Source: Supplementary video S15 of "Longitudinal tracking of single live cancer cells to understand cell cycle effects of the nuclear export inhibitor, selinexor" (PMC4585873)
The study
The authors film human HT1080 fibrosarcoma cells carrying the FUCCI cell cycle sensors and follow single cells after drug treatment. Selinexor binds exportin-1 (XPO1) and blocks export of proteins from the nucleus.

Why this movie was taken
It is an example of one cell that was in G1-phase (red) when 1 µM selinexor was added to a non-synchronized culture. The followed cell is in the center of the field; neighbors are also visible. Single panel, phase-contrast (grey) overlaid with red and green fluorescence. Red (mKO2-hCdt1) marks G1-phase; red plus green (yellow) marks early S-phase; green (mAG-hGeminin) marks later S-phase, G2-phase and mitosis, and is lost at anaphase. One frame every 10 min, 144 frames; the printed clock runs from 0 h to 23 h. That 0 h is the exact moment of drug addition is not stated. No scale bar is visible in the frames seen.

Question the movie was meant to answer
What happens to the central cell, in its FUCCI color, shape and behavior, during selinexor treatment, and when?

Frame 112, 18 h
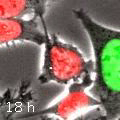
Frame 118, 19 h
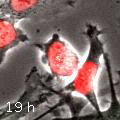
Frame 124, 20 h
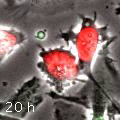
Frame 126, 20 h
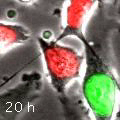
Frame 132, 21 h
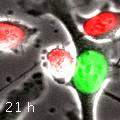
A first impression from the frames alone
The G1 cell cycles between rounding/blebbing and re-spreading before its final collapse. Seen: the central cell retracts and turns spiky at about 18-19 h, then rounds with blebs. It becomes angular and re-spreads into a tapered, smooth-sided shape at about 20 h (frame 126). It blebs again by frame 127, rounds by frames 131-132 and stays rounded and refractile to the end. The Cdt1 reporter stays on without geminin while the nucleus is readable, so this is not mitotic rounding. Established: blebbing needs active actomyosin, and in classical apoptosis ROCK1 cleavage makes contraction irreversible. Inference: the first episode may be sublethal contractile or adhesion failure, or a partial apoptotic commitment that the cell reversed. Death timing scored from rounding alone would then be wrong by hours.

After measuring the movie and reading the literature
Dying cell partly rounds, flattens, then collapses
One drug-treated cancer cell drew in, thickened and put out small blebs, flattened again for about an hour without fully spreading, and then collapsed for good, while another treated cell thickened and flattened in a similar way without dying.

What cannot be settled comes first: no movie carries a death marker, and there is no vehicle cell held long in G1. Cause and commitment are therefore untested.

The event itself is real in 1 of 1 tracked cell in S15. Its edge is ragged from about frame 90, spiky at 110, and bears round dark blebs at 117-122. Cells that thicken look bright in phase contrast. Brightness over the centre, relative to background, rose from 0.85 at frame 108 to 1.69 at 118, fell to 0.83 at 126, then rose to 2.96 at 133 and stayed at 2.24 or above. Background was 89 and 88 at the peak and the trough, so this is not a display change.

It was described too strongly. The first peak had 6% saturation against 59-88% at the end, so the cell thickened and did not round up. At frame 126 its footprint, 1008 px, did not exceed that of the already contracted cell at 110, 1059 px. Blebs persist in most frames between. A neighbour pressing past may contribute. This is one partial cycle, then collapse.

The full series in five other movies changed my account. Among 3 other selinexor centre cells, S14 thickened to 2.0 at frame 236, was back to 1.05 at 245, and was flat at 268-272 and intact at 285. S17's crossings were overlap and debris. S16 died abruptly without a prelude. So reversible contraction occurs in 1 of 3 others, and the whole sequence ending in death in 0 of 3. The measure finds known mitoses in S14 and S10 and the S16 death, but also fires on the spread S2 cell, so images had to decide.

The likeliest reading, about 70%, is unstable contraction and adhesion in a live, sick cell, followed by execution near 22 h. S14, an S16 bystander and known reversible blebbing in HT1080 favour it. One slow apoptosis with a lull is the main rival. Reversed apoptosis is known after stressor removal but has no support here.

The first reader's consequence fails for this paper: its Methods require blebbing, rounding-up and cessation of normal dynamics, checked in every frame. A score at first bleb would shift this one death by about 2.5 h, against curves spanning tens of hours. The paper reports the G1 death, not the episode in what I read. This is a small new instance of familiar behaviour.

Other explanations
1. One slow apoptosis with dynamic blebbing, frame 126 being a lull (about 20%). For: spikes before blebs is an order reported in dying doxorubicin-treated HeLa; blebs persist in most frames 119-125. Against: brightness returns fully to baseline; S14 reverses and survives.
2. Partial caspase commitment reversed in drug, then death (about 5%). For: reversal is documented after stimulus removal. Against: no marker, no washout here; in neuronal lines reversible blebbing was caspase-independent.
3. Pressure from the red neighbour at 117-125, or ordinary migration (about 5% alone; plausible contributor). For: contact at 119 and 123. Against: spikes begin at 110.
4. Display or focus artefact: unlikely for the cycle (background 89 and 88), but the brighter display from about frame 100 exaggerates the spikes relative to early frames.
5. Mitotic rounding: not supported; red stays and no green appears. Real mitoses are green and are found by the same measure in S14 (peak 3.17 at 56) and S10 (1.91 at 90).

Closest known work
Nearest: PMC10329692 (opened). Neuronal lines shrink and bleb and recover, without caspase dependence there, but not after cytochrome c release. Same: reversible blebbing and shrinkage. Differs: ethanol removed, markers used, full recovery. Left as new: one HT1080 cell flattening partly with selinexor apparently still present, then dying.
PMC6170572 (opened): anastasis review, reversal after washout.
PMC10778383 (opened): HT1080 blebbing in 0-5% of untreated cells, reversible with Arp2/3 inhibition; no death.
PMC12384366 (opened): spikes then blebs in doxorubicin HeLa; progressive, no flattening in passages read.
PMC4585873 (source, opened): this cell's G1 death, not the episode.
PMC8087448 (abstract only): ROCK1 cleavage needed for forceful apoptotic contraction and blebbing.
PMC12877012 (abstract opening only): photoreceptors recover from rounding and blebbing.

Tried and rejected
My first version said no other centre cell repeated the event, from sampled frames; the full series overturned that for S14. Whole-cell area was demoted because of merging and halo. White fraction in a 24 px disc was contaminated by neighbours. The first cross-movie run crashed after S15; rerun in a check. 
Against my measure: it is not specific. The S2 (PD0332991) cell crosses 1.4 in at least 12 episodes although it stays spread in sampled frames, with no saturation, so crossings there reflect dim background and nuclear signal or texture. S17 crosses 1.4 three times (frames 211, 244, 275); the pictures show an overlapping cell and bright debris on the nucleus. S14 at 179 and 206 is debris or a neighbour, and its brief last rise is unresolved. So crossings were accepted only when the images showed the cell changing. The 57 S15 neighbour nuclei (median 0.93, 99th percentile 1.15) almost all predate frame 116 and are not simultaneous controls. S10 is 15 h long and cannot give a G1 base rate. Literature searches 21 and 31 gave no direct match among returned abstracts.

